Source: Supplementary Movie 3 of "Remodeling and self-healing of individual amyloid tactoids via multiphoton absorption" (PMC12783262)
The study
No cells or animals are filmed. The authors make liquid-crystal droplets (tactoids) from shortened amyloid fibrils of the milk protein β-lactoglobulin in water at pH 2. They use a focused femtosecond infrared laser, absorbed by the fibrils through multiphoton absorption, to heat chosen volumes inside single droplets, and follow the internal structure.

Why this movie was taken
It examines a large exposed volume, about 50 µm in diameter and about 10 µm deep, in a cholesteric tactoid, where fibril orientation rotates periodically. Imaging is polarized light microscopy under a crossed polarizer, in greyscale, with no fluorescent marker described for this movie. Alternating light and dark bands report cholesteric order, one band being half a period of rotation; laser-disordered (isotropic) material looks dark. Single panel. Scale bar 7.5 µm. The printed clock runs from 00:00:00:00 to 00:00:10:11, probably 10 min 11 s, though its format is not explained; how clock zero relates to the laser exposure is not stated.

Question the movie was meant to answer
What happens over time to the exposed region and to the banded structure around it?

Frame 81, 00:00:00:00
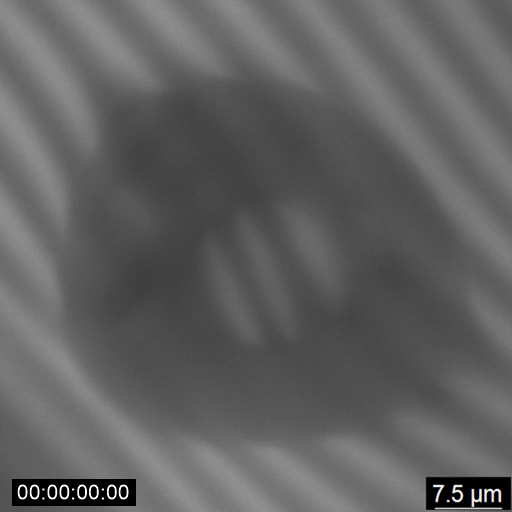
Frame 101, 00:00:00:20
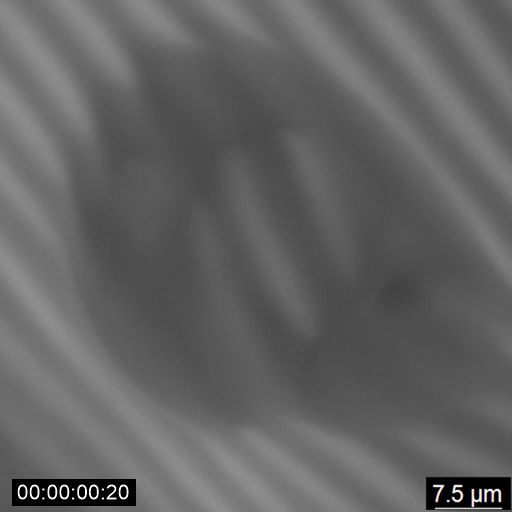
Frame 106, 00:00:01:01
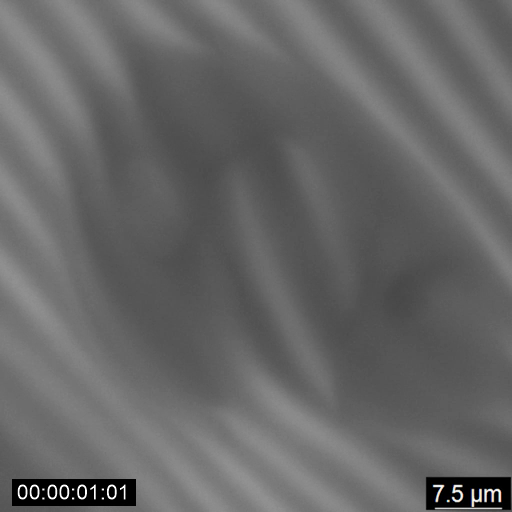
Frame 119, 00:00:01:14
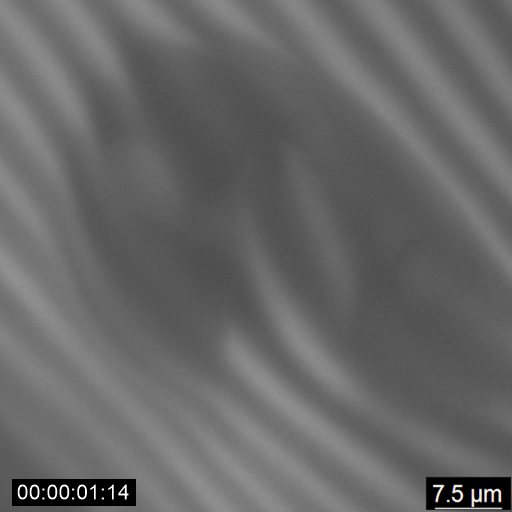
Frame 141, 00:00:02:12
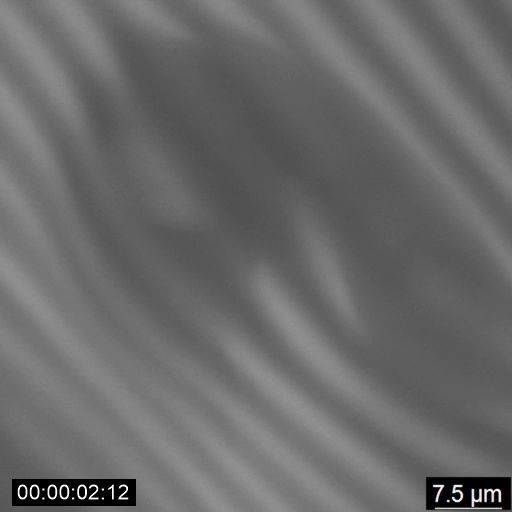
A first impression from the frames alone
The island first rotates away from the surrounding orientation, and only later is captured by it. Seen: by eye, the near-side and middle island bands at frame 88 lie about 50° from horizontal, close to the far-flank cholesteric (about 48°), while the far-side band is already steeper (about 70°). By frames 101–106 the middle band is near 65° and roughly parallel to the far-side band. The island therefore becomes more uniform by adopting its own steep orientation, increasing its mismatch with the outer order just before its lower ends join outer bands. The notes describe the steep tilt as something simply replaced by the surroundings and do not report this opposite early rotation. Inference: while separated by disordered fibrils, a small cholesteric domain may choose its axis from its own shape, internal elasticity or residual flow, and feel the outer template only after contact. That would be two stages with different drivers. Frame 81, where the bands are also steep, precedes an abrupt change in layout and cannot safely be put in the same sequence.

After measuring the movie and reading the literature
Island's stripes tilt away before joining
In the one event filmed, a small striped island inside a laser-melted hole in a protein liquid-crystal droplet turned two of its three stripes away from the main outer stripes, making its stripes nearly parallel, and most of that turn came before the island visibly touched the stripes around it.

This is one event in one movie, and its cause is untested: there is no depth-resolved imaging and no repeat.

When a large disc inside a cholesteric amyloid droplet is melted by laser, a small three-banded island appears in the dark hole and later joins the surrounding stripes. The first reader saw it rotate away from the outer direction before capture. The turn is real in the image plane. Between frames 91 and 103 the middle band steepens smoothly from 52.7 to 66.6 degrees, also in a fixed window at its centre. The near band follows until it fades; the far-side band barely moves. So two of three bands turn, and it is not a rigid rotation. The far outer bands stay near 50 degrees, so the camera did not rotate. No brightness bridge joins island and lower wall before frame 100; the middle band is joined at 105. About 8 of its 14 degrees therefore precede visible contact.

It is not the first move. The whole-island angle falls from 73 to 56 by frame 91 before climbing to 70. That earlier swing toward the outer direction is carried by the near and far-side bands; the middle band is flat from frame 83. From frame 83 to 103 the fan between far-side and middle bands closes from 26 degrees to zero. An island making its own bands parallel is the simplest description, but the fan was absent at frame 81, before a gap, and re-opens by 4-7 degrees after 103. That elasticity drives it is inference.

Independence from the surroundings is not shown. Left and upper-left rim bands are steep and steepen further in the same frames. Lower-left bands shift by a few pixels. The near band is replaced by a blurrier one, the island loses fine detail and flank contrast changes. Another depth coming into view, or a helix tipping out of plane, could produce part of the apparent turn.

The printed clock is 24-fps playback time, with duplicates and jumps; Fig. 3i suggests frames 81-105 span about 230 s, so rates should not be quoted.

The paper reports that the nucleus began with a different orientation and merged; its figure skips the swing. Band bending during fusion is known in cellulose tactoids. None of four other inspected movies contains such an island. What is new is a measured, non-monotonic angle course for one reported healing event; z-stacks through repeated exposures would be the test.

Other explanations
1. Depth or helix-axis tilt (about 30%). For: near band fades and is replaced by a longer diffuse one; island fine-detail ratio falls from 0.190 (f92) to 0.143 (f105) with the far flank at 0.18-0.19; top-left ratio rises 0.188 to 0.211 and lower-left 0.217 to 0.233; far-flank contrast rises from 8.5 to 9.3 over f92-99. Against: smooth, continuous turn of the middle band. Not excluded without z-stacks.

2. The near wall acts as template, remotely or by contact out of plane (about 20%). For: left and top-left rim bands are steep and steepen over the same frames. Against: the island ends slightly steeper than the left wall. Rim interpolation too weak to decide.

3. Residual flow or drift (about 10%). For: lower-left bands shift by about 2-4 px between f92 and f99, and the far flank by up to 4.6 px between f99 and f106. Against: the far flank is static to about 0.3 px at f92-99, when most pre-contact turning occurs.

4. Stage/camera rotation or segmentation artefact (<1%). Far-flank angle constant; angles agree over 8 settings.

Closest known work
Nearest: PMC12783262 (source, opened): the same event; reports a different initial orientation and later merging. Left as new: the angle-time course, the toward-then-away sequence, and that part of the turn precedes visible contact.
PMC4857480 (opened at passages): cellulose nanocrystal tactoids fuse; bands bend, fold, elongate or dislocate. Same: soft cholesteric layers deform to join. Different: free droplets, no nucleus in a melted hole, no turn away before contact in the passages read.
PMC9120485 (opened at passages): amyloid tactoids relax in shape and internal structure. Same: internal relaxation of small amyloid droplets. Different: isolated droplets, no ordered wall.
PMC7493995 (opened at passages): beta-lactoglobulin cholesteric fronts grow from capillary walls. Same: order returns through a dark zone. Different: wall-driven, no reorienting nucleus.
Six searches showed no title or abstract opening describing a cholesteric nucleus turning away before capture; open PMC only.

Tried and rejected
- Harmonic interpolation of rim orientation into the core: weak (0.02-0.44) and jumping between 26 and 63; discarded.
- Treating f81 and f82 as continuous: rejected; far-side band jumps 62 to 84 and the lower-left flank shifts by over 13 px.
- Near-band angle after f99: not used; the segment changes identity.
- 'All three bands turn toward the outside first': narrowed, because the middle band is flat from f83.
- A first phase-correlation run failed on an argument and was rerun.
- Seeking a repeat in Movies 1, 2, 8 and 9: no comparable island.

